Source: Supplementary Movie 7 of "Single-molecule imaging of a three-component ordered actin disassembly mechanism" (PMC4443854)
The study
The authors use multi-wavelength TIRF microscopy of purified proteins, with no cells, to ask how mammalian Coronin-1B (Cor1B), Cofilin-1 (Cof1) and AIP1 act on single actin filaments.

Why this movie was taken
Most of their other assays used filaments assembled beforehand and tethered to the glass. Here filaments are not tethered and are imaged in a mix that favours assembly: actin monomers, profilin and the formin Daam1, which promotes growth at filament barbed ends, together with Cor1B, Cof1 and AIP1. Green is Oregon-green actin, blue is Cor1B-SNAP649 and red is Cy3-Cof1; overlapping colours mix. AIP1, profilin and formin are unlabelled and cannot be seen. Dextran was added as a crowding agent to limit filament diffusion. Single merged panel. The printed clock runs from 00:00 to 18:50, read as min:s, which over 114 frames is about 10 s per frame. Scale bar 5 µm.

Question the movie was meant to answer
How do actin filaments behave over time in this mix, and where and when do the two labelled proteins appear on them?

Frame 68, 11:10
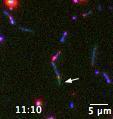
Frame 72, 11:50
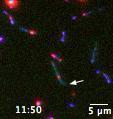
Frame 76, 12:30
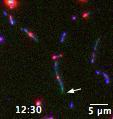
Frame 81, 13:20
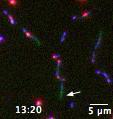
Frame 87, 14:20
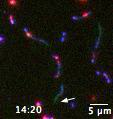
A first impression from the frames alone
Old Cor1B-rich fragments neither regrow nor shrink for almost eight minutes. Seen: the piece freed at 11:00 stays about 3.3 µm long to 18:50 while other tips in the same solution gain several µm. The old far-side fragment also persists with little change and carries some Cof1. Both ends of each piece look inactive. In other work Cof1, AIP1 and coronin block growth at new barbed ends, but that alone does not explain the absence of visible pointed-end loss. Guess: Cor1B side-binding or glass contact stabilises the lattice, or both ends are capped.

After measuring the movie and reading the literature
Cut actin pieces do not visibly regrow
Five of five pieces cut from growing actin filaments failed to regrow in this movie, but only two were followed long enough to test shrinkage: one slowly lost about a tenth of its length, near the natural rate, and the other lost nothing measurable.

When a growing actin filament is cut, the older piece gains a new barbed end that should regrow in this monomer-rich mix. The first reader saw such pieces stay unchanged for almost eight minutes and proposed that their pointed ends must also be held.

The evidence against a general statement comes first: of two pieces followed throughout, one shrinks and one does not. A third is too short-lived to tell.

The missing regrowth is solid. None of five cut pieces extends, while two tips in the same field grow at roughly 22-27 nm/s.

The piece freed at frame 67 is not frozen. Fits shorten it by 0.6-1.05 nm/s in all seven fixed-width tests, about 0.3 µm in all. Synthetic dimming rods in the same background show no such false loss. The change is about one pixel, and the model-free width barely falls in blue, so this is a careful measurement of a small effect in one piece. After drift correction the loss is at the upper end, pointed by the direction of growth. The rate, 0.24-0.37 subunits/s, is at or just above bare pointed ends, 0.14-0.17. Bare loss over this time is under a pixel, so looking unchanged needs no special stabiliser.

The lower-right piece disagrees. With its neighbouring dot modelled, it shows no loss and a slight apparent gain. It brightened, which may bias the fit, but real stabilisation by Cor1B, glass contact or capping is open. Further pieces shorten in steps where Cof1-rich ends vanish, so inertness is not general.

The source paper reports the missing regrowth and counts 2 of 48 severed ends growing with all three proteins. It says fragments here disassembled, presumably from pointed ends. Its Figure 6a shows the first piece almost unchanged and gives no rate. For the two long-followed pieces, 'disassembled' overstates what the movie shows over 450 s: slow loss in one, none in the other.

Seen: no regrowth in five pieces, slow pointed-end loss in one, none in another. Untested: that AIP1 is the cap, that Cor1B stabilises, and the role of the glass. The movie has no omission control and AIP1 is unlabelled. The block also lasts longer than the 137 s mean AIP1 dwell; rebinding or bleaching could explain that.

Overall this is mostly an ordinary result: known blocked regrowth, slow loss near a known rate, and one unexplained stable piece.

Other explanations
1. Cor1B side-binding stabilises the lattice. For: F6 does not shorten. Against: F1 is Cor1B-rich too and loses at or above the bare rate (1 of 2). Decisive test, the same movie without Cor1B, was not available. About 10% for F1, 30% for F6. Cor1B blocking cofilin's ACCELERATION of loss (ADF reaches 3.7 subunits/s) is untested.
2. Glass contact or light-induced dimers slow loss. For: pieces stay put; dimer slowing is cited in checks. Against: PEG-coated glass, untethered filaments; F1 still loses. No bare-actin control here. About 20% as a contributor to F6.
3. Both ends capped. Against for F1: upper end recedes. About 10% for F6.
4. Balanced gain and loss. One-colour actin cannot exclude it; F1's barbed end is still. Under 5%.
5. Artefact (bleaching, drift, chroma bleed, fit width) makes F1's shrinkage. Against: seven fixed-width fits, synthetic rods, constant blue amplitude, independent fiducial. For: blue half-height width barely falls, only one piece shows it. About 15%. Green inside blue pieces is not an independent actin readout.

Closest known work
Nearest: PMC4443854 (source; opened). Same blocked regrowth; differs in saying fragments disassemble, without a rate.
PMC5505869 (passages opened): bare pointed ends 0.17±0.04 subunits/s, up to 3.72 with 5 µM ADF; no coronin or AIP1.
PMC6876572 (passages opened): control 0.14±0.04, yeast cofilin 0.43±0.1, with Srv2/CAP about 44; F1 lies between the first two.
PMC10638096 (review; passages opened): coronin-cofilin-AIP1 sever and cap; strongest pointed-end acceleration credited to CAP with cofilin, but also says AIP1 with cofilin possibly accelerates pointed-end loss, which F1's rate does not show.
PMC6876575: abstract only.
Left as new: a loss rate for one fragment, and one fragment with no measurable loss, in the three-protein mix.

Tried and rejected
F6 blue fit without its dot was bimodal; refitted with the dot modelled. LL and the lone blue spot are too small or disturbed for slopes. F2 has 17 usable frames, +0.60±0.49; the longer F2 run in a check includes earlier severing and was dropped. F3's luma -7.45±1.11 includes stepwise contraction and a red blob at frame 104, so it is not a pointed-end rate. Supp 8 lengths too noisy. The third tip-speed series in a check (F6_BR) is erratic and unused. Green half-height widths failed often. Searches gave no direct report of coronin slowing pointed-end loss.

